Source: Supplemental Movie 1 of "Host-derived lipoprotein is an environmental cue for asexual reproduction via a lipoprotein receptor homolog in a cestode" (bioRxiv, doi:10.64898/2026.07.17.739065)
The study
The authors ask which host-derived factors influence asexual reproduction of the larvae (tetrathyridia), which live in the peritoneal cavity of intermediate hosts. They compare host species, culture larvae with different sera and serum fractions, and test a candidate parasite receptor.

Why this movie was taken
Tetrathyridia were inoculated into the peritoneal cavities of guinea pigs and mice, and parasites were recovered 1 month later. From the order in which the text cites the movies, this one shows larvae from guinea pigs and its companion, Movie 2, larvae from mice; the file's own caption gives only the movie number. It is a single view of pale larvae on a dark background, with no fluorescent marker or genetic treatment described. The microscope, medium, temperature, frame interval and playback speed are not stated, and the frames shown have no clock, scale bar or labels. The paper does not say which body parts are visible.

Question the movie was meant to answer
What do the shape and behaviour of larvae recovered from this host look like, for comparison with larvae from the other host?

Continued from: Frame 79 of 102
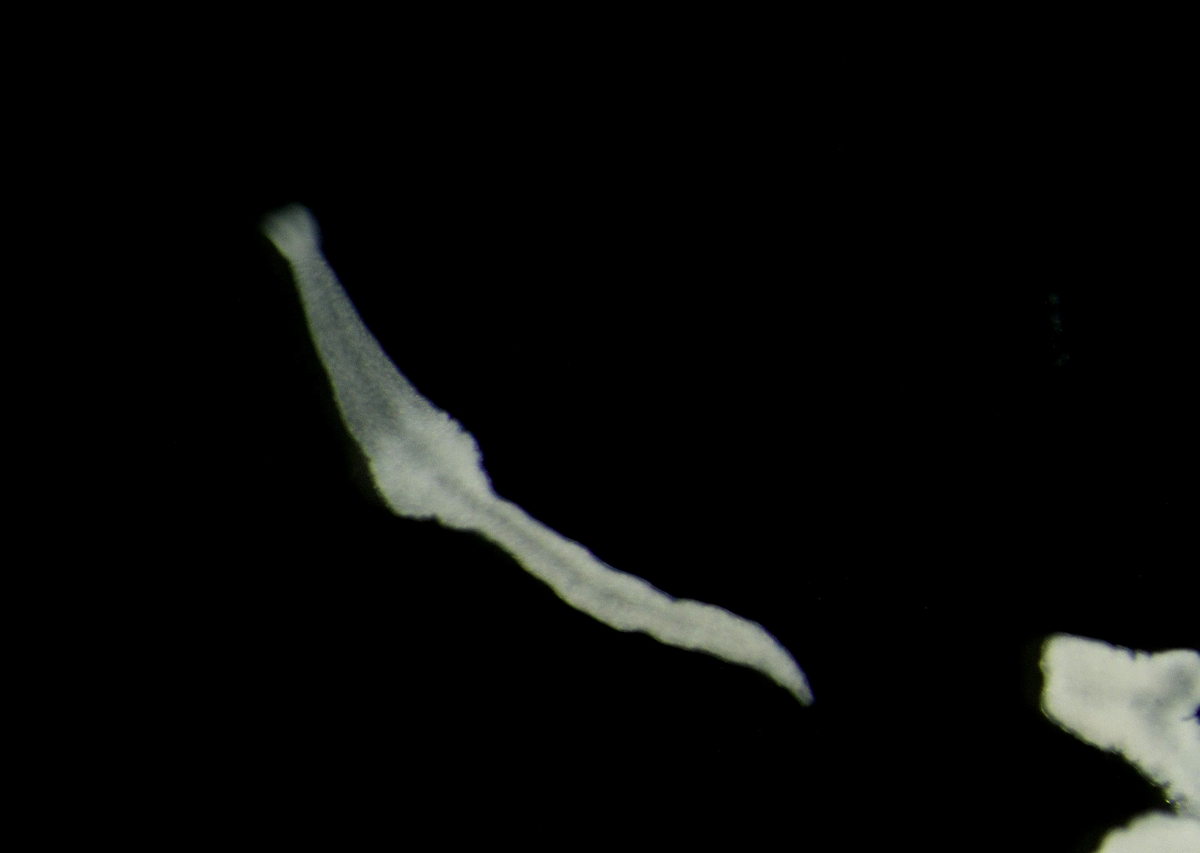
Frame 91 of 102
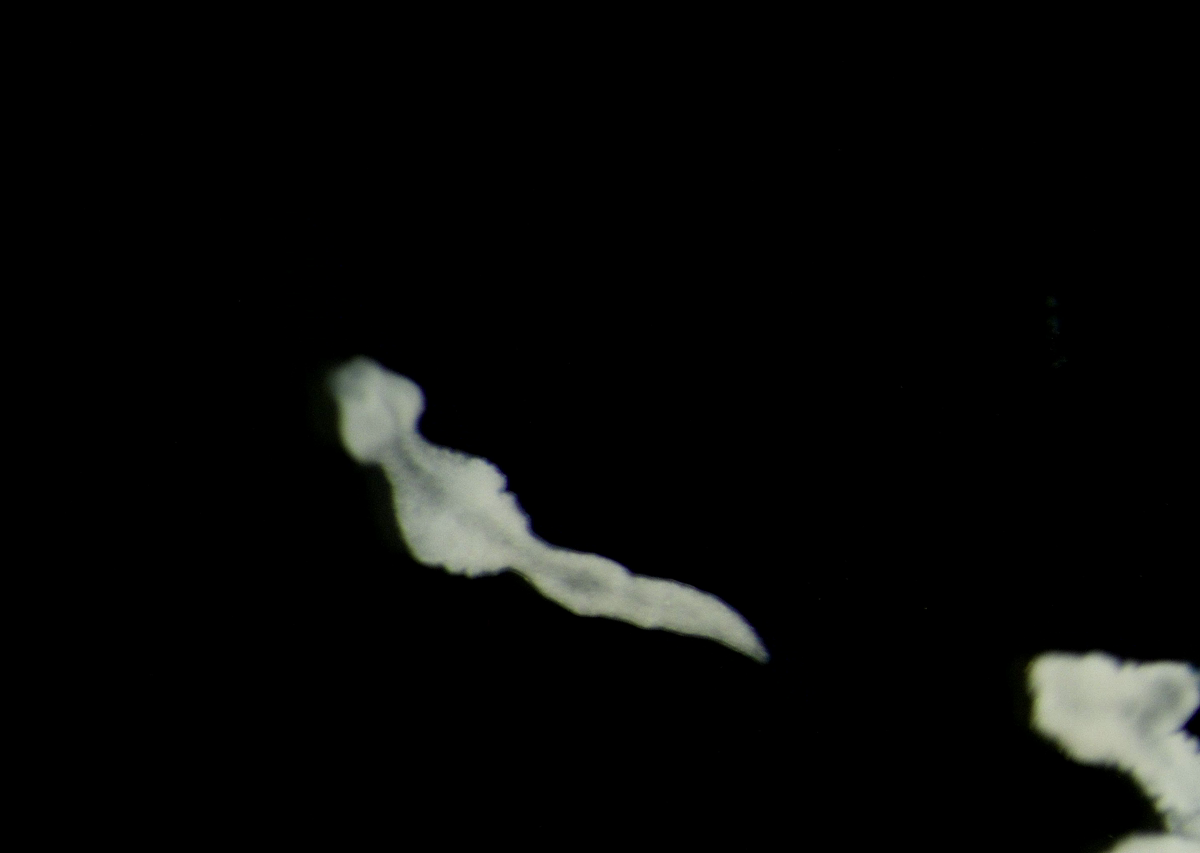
The larva reverses its long reach, losing more than a quarter of its length by shortening from both ends toward the bulge. The scolex retreats steadily, slowing slightly, while the tail tip moves forward and the trunk thickens slightly. The shares of tissue ahead of and behind the bulge now hardly change, unlike during the reach. This is therefore probably longitudinal muscle contracting along most of the body rather than more tissue passing through the bulge. There is little crawling, because the bulge itself slips rearward. The translucent forebody is packed back into dense tissue, and the bulge's coarser scalloping fits tegument buckling over a shortened wall. The dark midline broadens into a patch in the shortened trunk, as a compressed internal space or surface groove might.

Behind the flared scolex, neck tissue swells into lobes, making a knob on a short neck. This is probably a second bulge of contraction starting where the first one did. A dark patch stays at the knob's front, probably sucker tissue on the small scolex, so the large pale lobes behind it are neck, not suckers. Lobes that form this quickly are no evidence of scolex duplication, and the body shows no cleft.

The neighbour advances slightly, its margin more wrinkled.

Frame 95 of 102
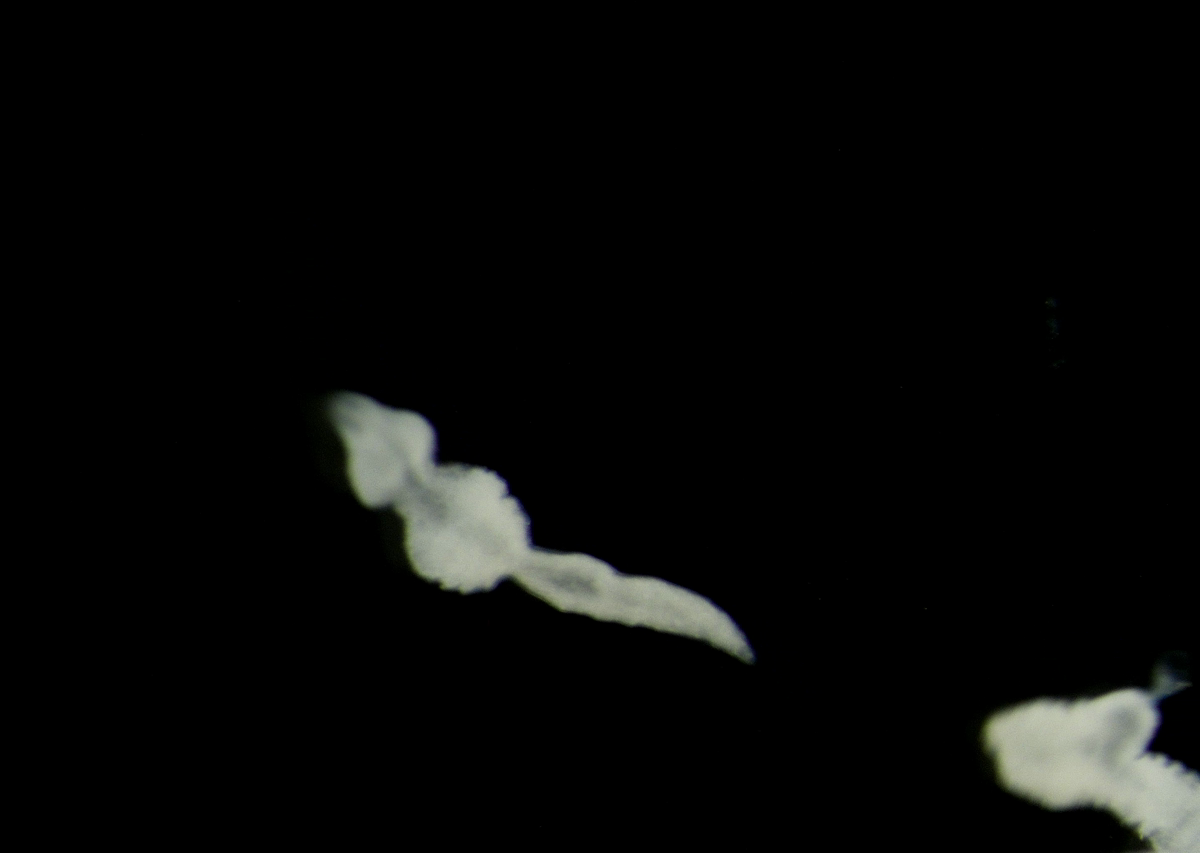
The larva is still shortening. The lobed knob retreats until its neck almost disappears against the bulge, which becomes rounder and more coarsely scalloped, while the tail tip creeps forward. The waist behind the bulge hardly moves, so longitudinal muscle is probably drawing both ends toward this region rather than driving crawling. As the knob is carried back, its front sharpens into a blurred cone with dark patches, probably the suckers on the scolex. This could be the scolex starting to push out by local circular squeezing, opposite to the trunk's contraction, though a tilt of the head could look similar.

The neighbour swings farther into view, its blunt end rounding and narrowing. One arm of its fork is now seen to end in a short, rounded lobe that moves with the rest, which favours one branched or folded body over two loosely overlapping larvae. A partial split remains possible, but the fork does not visibly deepen. Translucent material trailing from the lobe could be host tissue, mucus or shed surface material. The main larva remains unsplit.

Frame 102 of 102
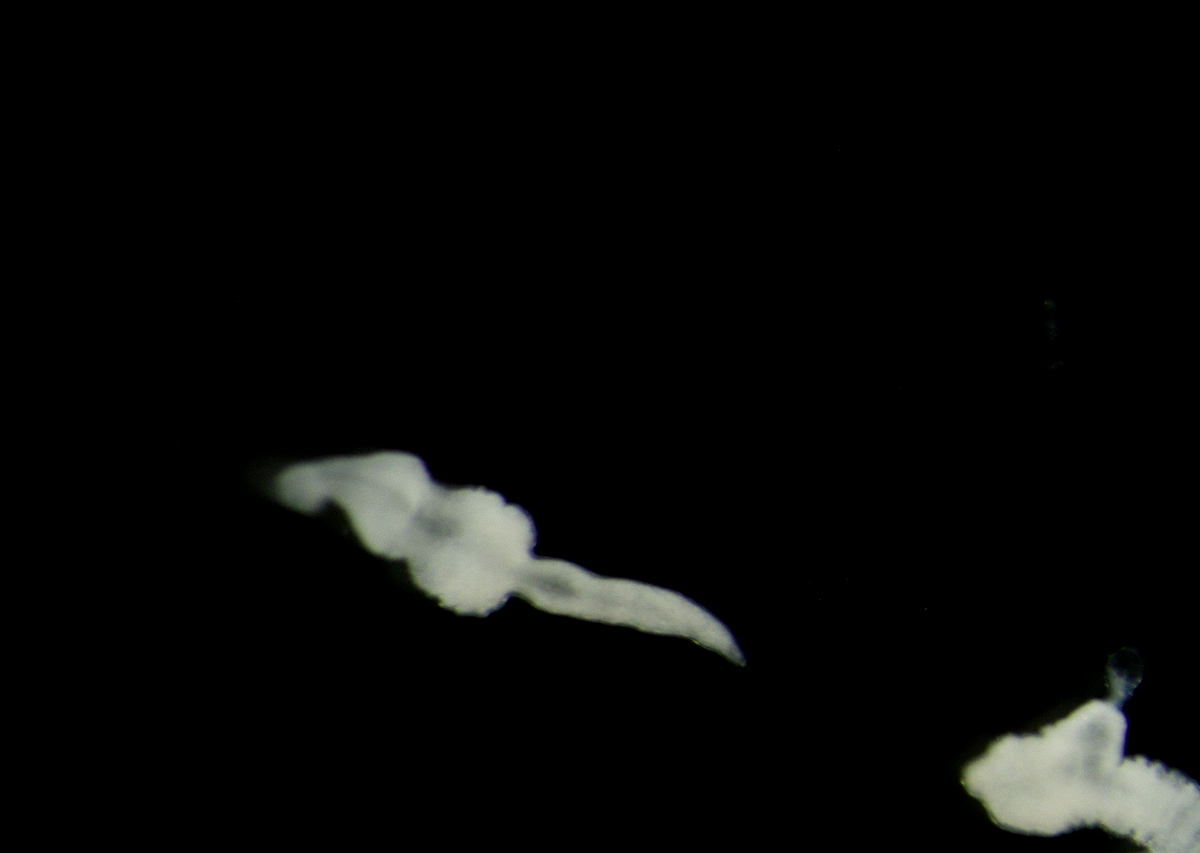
The larva pushes its scolex out again while its trunk keeps shortening slightly. The blurred cone first rounds into a small cap, then quickly lengthens into a slender process before slowing and sweeping sideways with the forebody. This supports local extension over a simple head tilt, probably by circular squeezing in front while longitudinal muscle shortens the trunk, whose tail tip creeps forward. The lobed knob stays behind the process as a bulge of neck tissue, much as the neck bulge did during the reach at frame 46. It closes on the older, scalloped bulge and the neck between them broadens, as a reversible constriction would. The older bulge has meanwhile slipped a little farther back, with about half of the larva's outline now ahead of it.

The neighbour's blunt end sharpens into a cone while its side lobe becomes triangular. The translucent material stays fixed to the lobe and now looks like a small stalked sac, possibly a tegumental bleb or adhering host tissue.

The main larva ends motile, with one apparent head and no cleft. The neighbour's fork remains unexplained, and this clip alone cannot show whether either larva will divide.

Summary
The tetrathyridium works as a muscular hydrostat: its soft parenchyma probably holds nearly constant volume, so circular squeezing lengthens it and longitudinal contraction shortens it. Frame numbers give the order of events, since real time is unknown. The larva shortened and curled its forebody, then reached forward (1–14). Its scolex showed two suckers (16–20), and it drew itself out into a slender, nearly even body by 37, with its earlier swellings dissolving in place. A new bulge then formed from neck tissue just behind the scolex (37–46). Between 37 and 102 this bulge travelled backward to mid-body while the trunk behind it shortened without thickening overall, so tissue passed forward through it as in a contraction wave. Meanwhile the scolex was pushed out (46), drawn back flush with the forebody with its suckers still exposed (59), and carried into a long reach that peaked at 78. The larva then shortened from both ends and a second bulge formed behind the scolex (79–95). By 102 the front extended again as the trunk kept shortening, leaving the larva clearly shorter than at 37. The bulges slipped instead of gripping, giving probing and reshaping with little sustained crawling. The larva kept one scolex and no visible cleft.

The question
The movie answers the question partly. The one complete larva, probably from a guinea pig, is motile, elongated and unsplit, with a tapering tail and a single scolex. Two suckers are seen together at 16–20, 39–43 and 59–64, as expected for one four-suckered scolex seen from one side, with no cleft between them, where fission is known to begin (PMC2917415). The far side is never seen. Its outline ranges from nearly even (37) to bulged and constricted (53, 91, 102), so no single frame represents its form. Its behaviour is repeated neck extension and shortening behind an exposed scolex, with bulges passing backward. A neighbour also moves, but it is cut off by the edge of view and carries an unexplained side lobe (91, 102), so single-bodied form cannot be assumed for all larvae. The companion movie, probably from a mouse, also shows one motile larva with an apparently single, sucker-bearing head. It is stubbier, about 3–4 times as long as its greatest width against 4–10 times here, and more deeply lobed. With one whole larva per movie, changing contraction and no scale or frame interval, this cannot establish a host difference, size, speed or how often larvae divide.

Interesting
1. A bulge travels from just behind the scolex to mid-body (37–102), and a second follows it (79–102), which suggests contraction waves that start at the neck and run backward. I am confident that the bulges move and that tissue passes forward through the first during the reach, less so that nerves pace them, because tissue displaced by circular squeezing could also move a bulge. Tracking marked points on the surface at a known frame rate, with phalloidin and nerve staining, and filming isolated fragments or larvae on a surface they can grip would test this.

2. The neighbour's side lobe carries a translucent, stalked sac (102). The lobe could be a second head, an incomplete split, a fold or a hind end. The last is suggested by a translucent thread at the hind end of the larva in the companion movie, and tetrathyridia sometimes shed their hind region in the intermediate host (PMC2917415). The sac could also be a tegumental bleb, injury or adhering host tissue. I am confident they move together but unsure of their identity. Sectioning, sucker and nerve staining, host-cell markers and following isolated larvae would separate these.

3. The dark midline becomes a compact patch as the trunk shortens (37, 91, 102). It could be a compressed excretory channel, a core with fewer calcareous corpuscles or a surface groove. My confidence in an internal space is low, since reflected light cannot show depth. Optical sectioning, histology and an excretory tracer would test it.

